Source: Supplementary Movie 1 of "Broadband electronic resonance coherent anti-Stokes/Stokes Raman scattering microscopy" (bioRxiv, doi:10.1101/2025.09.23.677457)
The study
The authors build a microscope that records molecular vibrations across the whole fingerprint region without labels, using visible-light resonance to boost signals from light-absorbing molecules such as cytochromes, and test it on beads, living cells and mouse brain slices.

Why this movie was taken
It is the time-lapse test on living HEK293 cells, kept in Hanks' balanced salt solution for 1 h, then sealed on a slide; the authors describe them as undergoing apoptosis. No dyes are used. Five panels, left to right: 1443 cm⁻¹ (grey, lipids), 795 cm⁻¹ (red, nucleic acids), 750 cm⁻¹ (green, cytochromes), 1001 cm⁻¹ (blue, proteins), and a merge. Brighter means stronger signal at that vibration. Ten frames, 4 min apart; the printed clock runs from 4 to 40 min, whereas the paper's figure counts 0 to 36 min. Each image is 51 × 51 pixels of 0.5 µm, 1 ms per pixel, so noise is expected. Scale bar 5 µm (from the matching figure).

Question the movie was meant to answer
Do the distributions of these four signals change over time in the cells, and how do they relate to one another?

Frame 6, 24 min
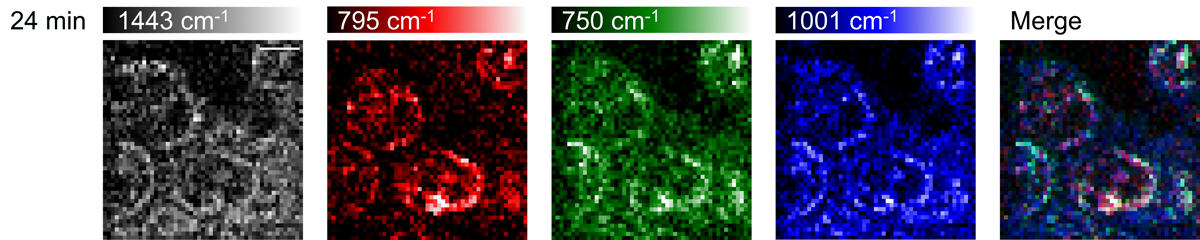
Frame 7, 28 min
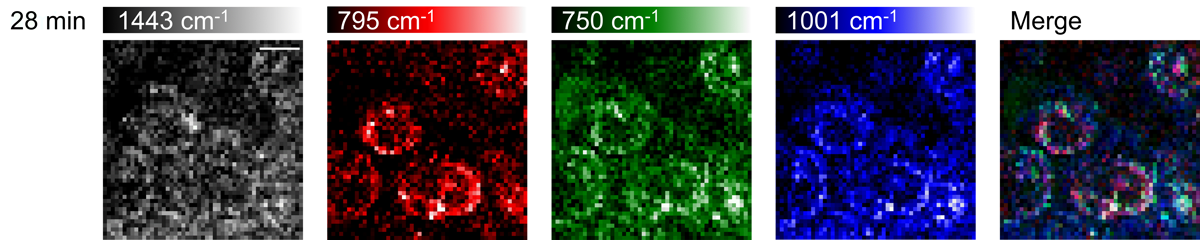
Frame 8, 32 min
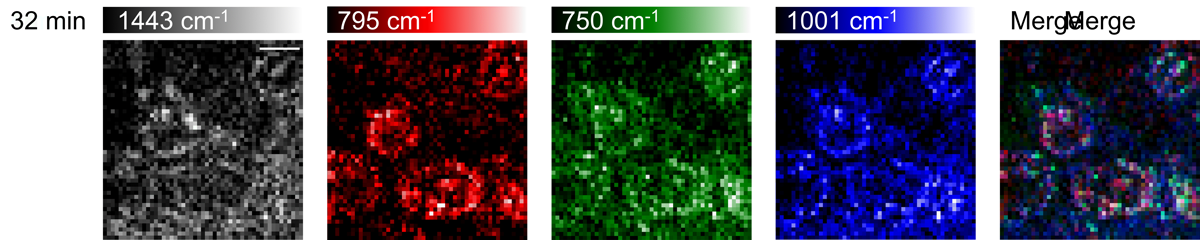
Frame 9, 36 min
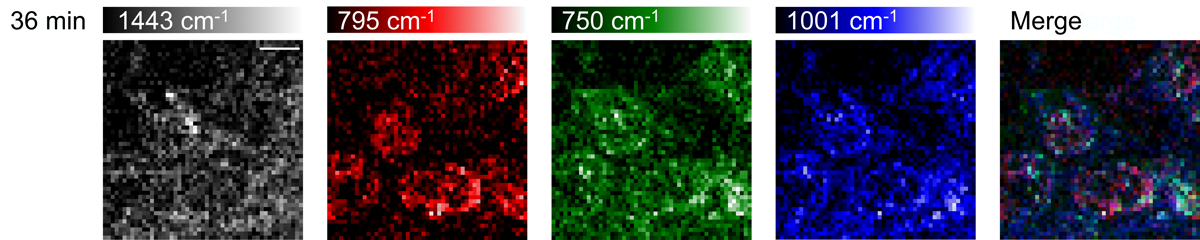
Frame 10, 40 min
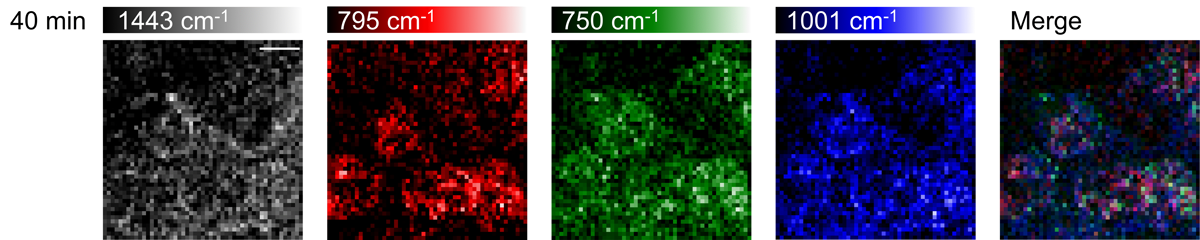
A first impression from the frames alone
One cell retracts and its nucleus becomes compact within 4 min, while neighbouring nuclei barely change. Frames: between 24 and 28 min the upper cell's lipid and protein margin draws back about 3 µm, and its nucleic acid and protein ring becomes smaller and stays small to 40 min. The gap-facing side moves in, while the border toward the neighbouring cells stays nearly in place. The lower and left nuclei keep almost the same outlines at 28 min. The nucleic acid goes from a beaded ring (28 min) to a more filled, then dimmer disc. Knowledge: peripheral ring condensation followed by nuclear collapse, with cell rounding, is a recognised apoptotic order, and cells enter it asynchronously. Inference: the cell may have committed between frames while still held by cell-cell contacts. A domed, detaching cell rising through the plane would give the same picture.

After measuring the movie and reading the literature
One dying cell's nucleus halves within four minutes
In 1 of 5 partly visible starved human cells, the free edge pulled in by up to 2-3 µm and the imaged cross-section of the nucleus fell by nearly half between two images four minutes apart, while the other four mostly just shifted with a small stage jump; this looks like an ordinary step of cell death, but neither nuclear volume nor the cause of death was measured.

What could not be tested comes first: there is no z-stack, death marker, unstarved field or unirradiated field. And one test failed: the upper cell at 28 min is not a uniformly shrunken copy of itself at 24 min (0.32, against 0.29 for a null interval). Volume loss is therefore inferred; the smaller profile is seen.

It is seen in 1 of 5 partly visible cells. The section of its nucleus falls from 71 to 38 µm2 (resampling ranges 63-71 and 33-38) and on to 27; other fit boxes give 37-41 µm2 at 28 min. The change had begun modestly by 24 min, and earlier areas scatter between 71 and 104.

The field moved at the same moment. Every region loses its match with the previous frame, signal drops and gap background steps up. A shift of 1-2 pixels restores 4 of 4 neighbours to 0.66-0.85 but leaves the upper cell at 0.25, even with a wider search. At 8-12 min, when the whole field changes, nothing is restored, so the test can see such a change. The neighbours' shifts differ slightly, so a small tilt is not excluded. Nor are they static: the lower nucleus falls from 85 to 69 µm2 and shrinks further.

After correcting for the slip, the free margin moves in 2.25-3 µm at the top and 0.5-1.25 µm at the right; the neighbour-side rim moves no more than the stage. What holds that side, other cells or glass, is untested.

The main rival is a rounding cell that shifts level. Against it at 28 min, 795 contrast rises 1.7-fold while the lower nucleus loses 10%, and the profile is a hollow ring, core/rim 0.46, as in a section through the middle. For it, the scaling test fails and later frames show a dim filled disc. I put real volume loss at 65%.

Compaction followed by sharp nuclear shrinkage is established in apoptotic neurons, and volume loss can start within minutes. Shrinkage and condensation can be reversed before cytochrome c release, so 'committed' goes too far. Apoptosis is the authors' label; photodamage remains possible.

Fig. 3c prints these frames; the supplement holds only the optical layout. The text read does not describe or measure the change. What is left as new is one label-free, one-sided example. A z-stack with a caspase reporter and an unirradiated field would settle it.

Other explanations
1. Cell rounds up or detaches, so the plane cuts another level (about 25% as the main cause). For: failed scaling match, ring to dim filled disc, area x contrast 7.1 to 4.7 to 3.9 at 32-40 min. Against, for the 24-28 min step only: hollow ring and higher density. It can also accompany real shrinkage.
2. Scene-wide focus jump as sole cause (about 5%). For: stage slip, signal loss and background step at this interval; neighbour shifts not identical (1-2 px), so a small tilt or focus change remains possible. Against: lateral shift alone restores 4 of 4 neighbours.
3. Tucker decomposition or display-scaling artefact as sole cause (below 5%). For: Methods; background offsets step at 28 min. Against: no shared fine-scale pattern in the empty gap; images close to full spatial rank; geometry changes in four channels.
4. Photodamage, osmotic or hypoxic injury as the trigger instead of starvation-induced apoptosis (about 40%; compatible with real shrinkage). Repeated pulsed exposure; no sample power in the passages read and no unirradiated control. Cannot be separated here.

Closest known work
Nearest: PMC9359995 (opened by passages). Apoptotic cortical neurons: chromatin compaction first, then relative nuclear size falls sharply within 30 min (0.94 at -10 min to 0.29 at +20 min; 29 apoptotic neurons). Same: condensation before abrupt nuclear shrinkage in single cells. Differs: labelled chromatin, caspase reporter, 10-min sampling. Left as new here: only a label-free example in one HEK293 cell, one-sided in plane.
PMC10329692 (opened by passages): shrinkage and nuclear condensation in stressed neuronal cells are reversible before cytochrome c release. Differs: labelled, hours. It warns against 'committed'.
PMC3430301 (opened by passages): volume decrease starts 2-5 min after staurosporine in HeLa. Differs: population cell volume, drug, no nucleus.
PMC4208781 (opened by passages): photodamage in label-free multiphoton imaging; bears on the laser rival.
PMC13426426 (opened by passages): published version of the source.
PMC3252932 (Raman cytochrome c in apoptosis, cited by the source): tried, not in the open collection, not read.

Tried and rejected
Single-circle ring fits locked onto short arcs; replaced by two-level ellipses. Thresholded areas were contaminated by neighbours; not used. First colour-bar inversion failed; repaired. First margin script crashed; rerun. The -130 degree ray is unreliable, as are -90 and -110 after 32 min. The top-right fit failed at 12 min (7 µm2). Scaled-copy test of simple shrinkage came out negative. Blended or repeated frames: rejected. Searches for ring/necklace/collapse staging found no direct paper.

